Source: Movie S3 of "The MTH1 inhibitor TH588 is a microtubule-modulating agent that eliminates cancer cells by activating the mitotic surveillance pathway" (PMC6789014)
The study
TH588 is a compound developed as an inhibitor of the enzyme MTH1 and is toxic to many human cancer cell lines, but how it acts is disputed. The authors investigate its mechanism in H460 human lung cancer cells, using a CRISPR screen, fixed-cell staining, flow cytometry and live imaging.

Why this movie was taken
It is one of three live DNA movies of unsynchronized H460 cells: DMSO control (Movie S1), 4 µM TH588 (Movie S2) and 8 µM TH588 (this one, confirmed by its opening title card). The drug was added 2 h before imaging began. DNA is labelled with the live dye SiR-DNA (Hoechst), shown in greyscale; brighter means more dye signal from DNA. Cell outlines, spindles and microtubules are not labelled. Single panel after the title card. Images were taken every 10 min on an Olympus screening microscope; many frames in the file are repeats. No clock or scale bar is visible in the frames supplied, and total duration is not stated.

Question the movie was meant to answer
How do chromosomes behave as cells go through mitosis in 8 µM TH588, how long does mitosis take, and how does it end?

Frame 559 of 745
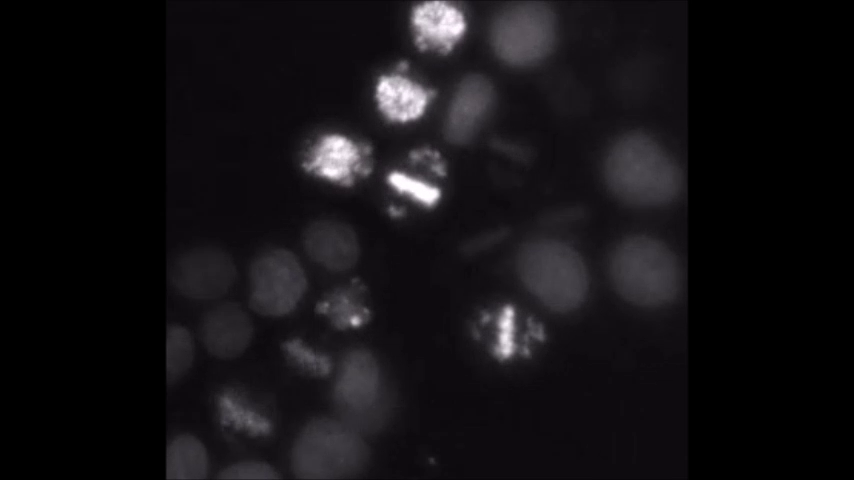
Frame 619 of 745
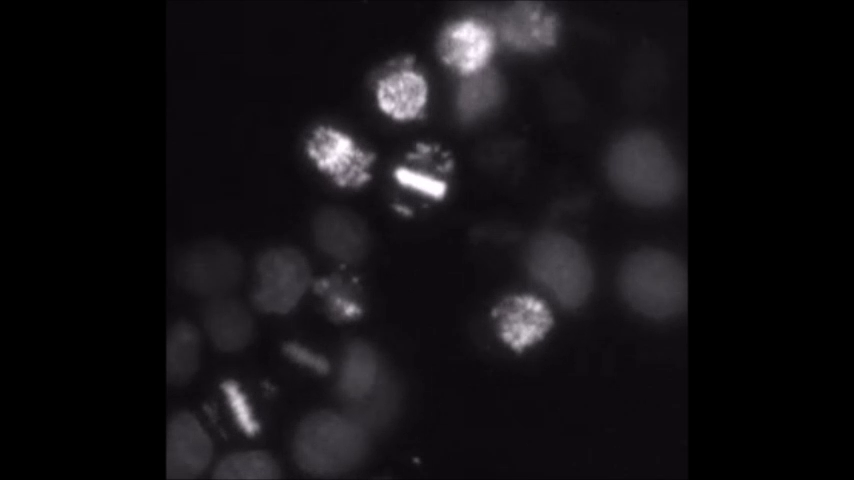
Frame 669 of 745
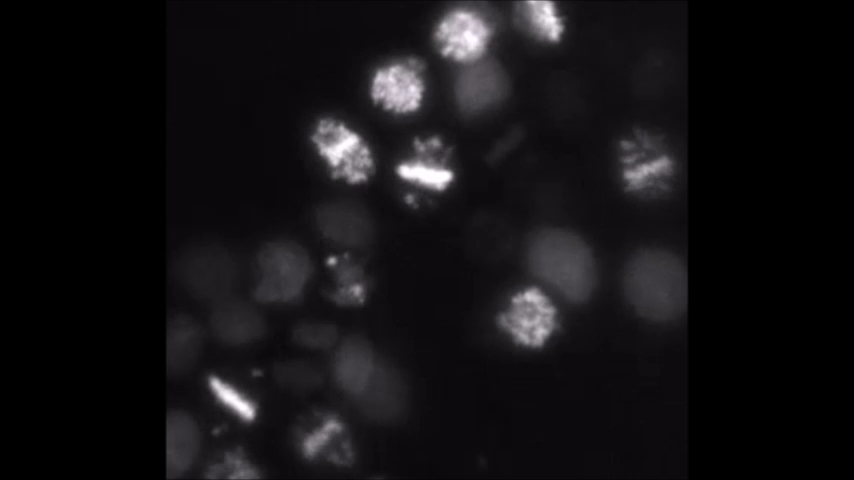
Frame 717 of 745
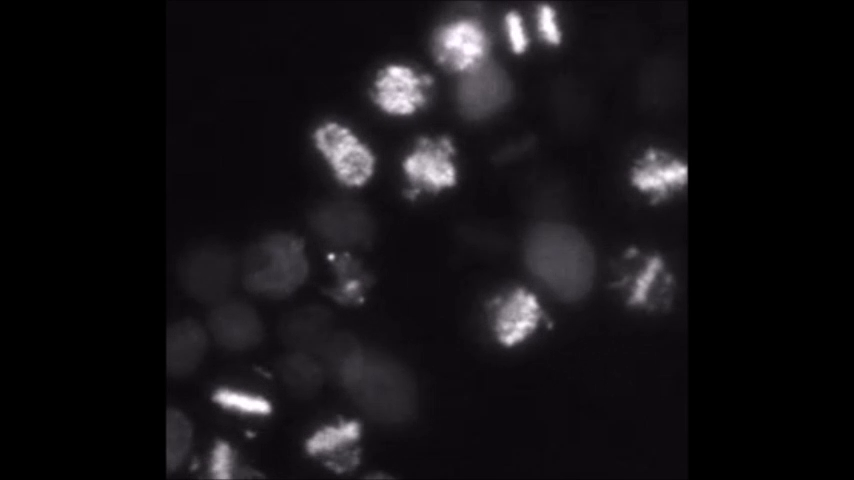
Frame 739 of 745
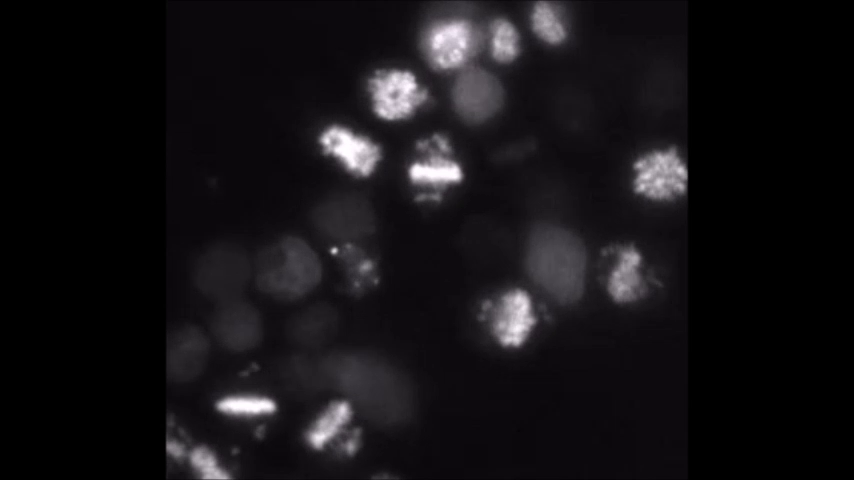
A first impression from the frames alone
After roughly 17 h or more of arrest, chromosomes redistribute into two rounded lobes, each with a dim centre, and the central plate fades without anaphase. Seen: at 425-531 this cell is a compact round mass. From about 559 chromosomes spread to both sides, and at 594-679 a bright band lies between two granular lobes. By 717-721 the band is nearly lost and the array looks like two joined rings that do not move apart. Known: prolonged metaphase can scatter chromosomes through partial cohesion loss (cohesion fatigue). Inference: the plate may be slowly emptying toward the poles through gradual sister separation, with the dim centres marking spindle poles or spindle volume coated by chromosomes. If so, an arrest that starts as failed congression ends as a different lesion. Only one of the four cells shows it, and tilt could contribute.

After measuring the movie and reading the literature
Long-stalled chromosome plate slowly empties into two lobes
In one drug-treated cancer cell stuck in division for most of a day, the tidy sheet of chromosomes gave way to two joined hollow-looking clumps without the cell dividing, which resembles the known decay of over-long arrests, though the cause was not tested.

What cannot be tested comes first: with DNA dye alone, nothing here shows whether sister chromatids separated, or where the spindle poles are. Also, the striking two-lobe form is seen in 1 of 5 cells followed through about 20 h or more of arrest.

A dividing cell normally holds its chromosomes in a flat plate for minutes, then pulls them apart. At 8 µM TH588 some cells stay at that stage for most of a day. The leftmost cell enters mitosis near frame 143, shows sharp edge-on plates twice, then a round disc, probably the plate seen face-on. From 559 chromosomes spread to both sides. By 605-679 a band lies between two lobes, and by 709-729 there are two joined rings.

Measured along a fixed axis, the array lengthens from 47-48 to 66-70 px, the band shortens from 49-54 to 34-39 px, and its DNA share falls from about 0.46 to 0.25-0.30, while total DNA signal is nearly steady. A neighbour that truly tilts and recovers keeps its band length at 52 px, so tilt alone is unlikely, though less firmly excluded once the band has gone. Tilt does hide the onset, which could be any time after 8.5 h. The rings are not an end state: the array contracts at 733-743.

Across the five cells, plate breakdown is clear in two: this one and one at 4 µM, which held an almost full plate for about 14 h, then broke down into Y-shaped outlines. Two others are round masses that may be face-on plates. One keeps its plate for about 21 h. DMSO cells never arrest for long, so they cannot test this.

The nearest known work, Stevens et al., shows that long metaphase arrests end in scattering through uneven cohesion loss, with spindle rotation and extra poles. It also cuts against this reading: taxol, which damps microtubules as TH588 does, inhibited such scattering, and plates in taxol later broke down from spindle damage. I therefore put cohesion fatigue at about one half and spindle failure with paired sisters at about a third.

The source paper reports arrest, slippage and duration; its live figure stops at 120 min, and Fig. S2 has no late live series. A later TH588 study followed fates for 6 h. What remains is a real, unreported example of a known kind, modest in interest: at least in some cells, 'permanent metaphase arrest' is not static.

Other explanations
1. Intact plate seen obliquely. Tested. Control: cell 4 really tilts at 711-727 and recovers at 731-743; its band length stays 52±1 px and array length 49 px. The leftmost cell instead shortens its band to 34-39 px and lengthens to 66-70 px. My earlier argument that a 41-45 px short axis alone excludes a plate was too strong, since a plate could lie along the 70 px axis; the visible band across that axis at 605-679 is what makes tilt unlikely. At 709-729, with little band left, tilt is less firmly excluded. About 7% as sole cause.
2. Spindle failure or remodelling with sisters still paired (detachment, decongression, pole splitting). For: TH588 damages spindles at 2 h, over 2 centrosomes in a minority of 8 µM mitoses, and plates in taxol broke down from spindle damage, not cohesion loss. Against: the array lengthens into two organised lobes. About 35%.
3. Pre-death change or slow slippage. For: contraction and brightening at 733-743. Against: granular condensed chromosomes and steady total for about 7 h. About 7%.
4. Anaphase with failed separation: lobes never part into compact sets. About 3%.
5. Display, bleaching, repeats: duplicates removed, total steady. Under 2%.

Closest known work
PMC3149067 (Stevens 2011; opened): nearest. Same: long metaphase arrest by five means, including CENP-E inhibition with polar chromosomes, ends in chromosome scattering with spindle rotation, extra poles and persistence in mitosis; single chromatids shown. Differs: not TH588 or H460, onset 44-360 min, no two-ring form in the passages read.
PMC8657032 (TH588 and low-dose nocodazole 2021; keyword passages opened): same drug, mitotic arrest with uncongressed chromosomes; fates for 6 h only; no passage on cohesion loss returned.
PMC12183885 (opened by keyword): nothing on scattering found; only a reference-list passage returned.
PMC5732777 (PARP inhibitors and cohesion loss; abstract only, not opened).
Left as new: a TH588 example in H460 first visible at about 16 h, and the two-lobe form in one cell.

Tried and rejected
Free-axis band fraction: fails on the late two-lobed cell, which gives no fall below its own face-on phase; replaced by a fixed axis with a tilt control. First script failed. Cell 2 as a second S3 example: free-band fraction falls from 0.49±0.03 (29 images) to 0.35±0.02 (44), with 0 of 44 later images reaching 0.42, but band length 50±2 and array 51±2 px equal the leftmost cell's round phase (50±3, 51±2), so a plate seen face-on for 7 h is not excluded and it is not counted. Cell 1: round mass by eye, not measured. Lower-right S3 cell: tilts and shows its plate again at 645. Lower-left S3 plates stay tight over a shorter time. A second S2 arrested cell kept its plate about 9 h and left mitosis or died without two lobes.

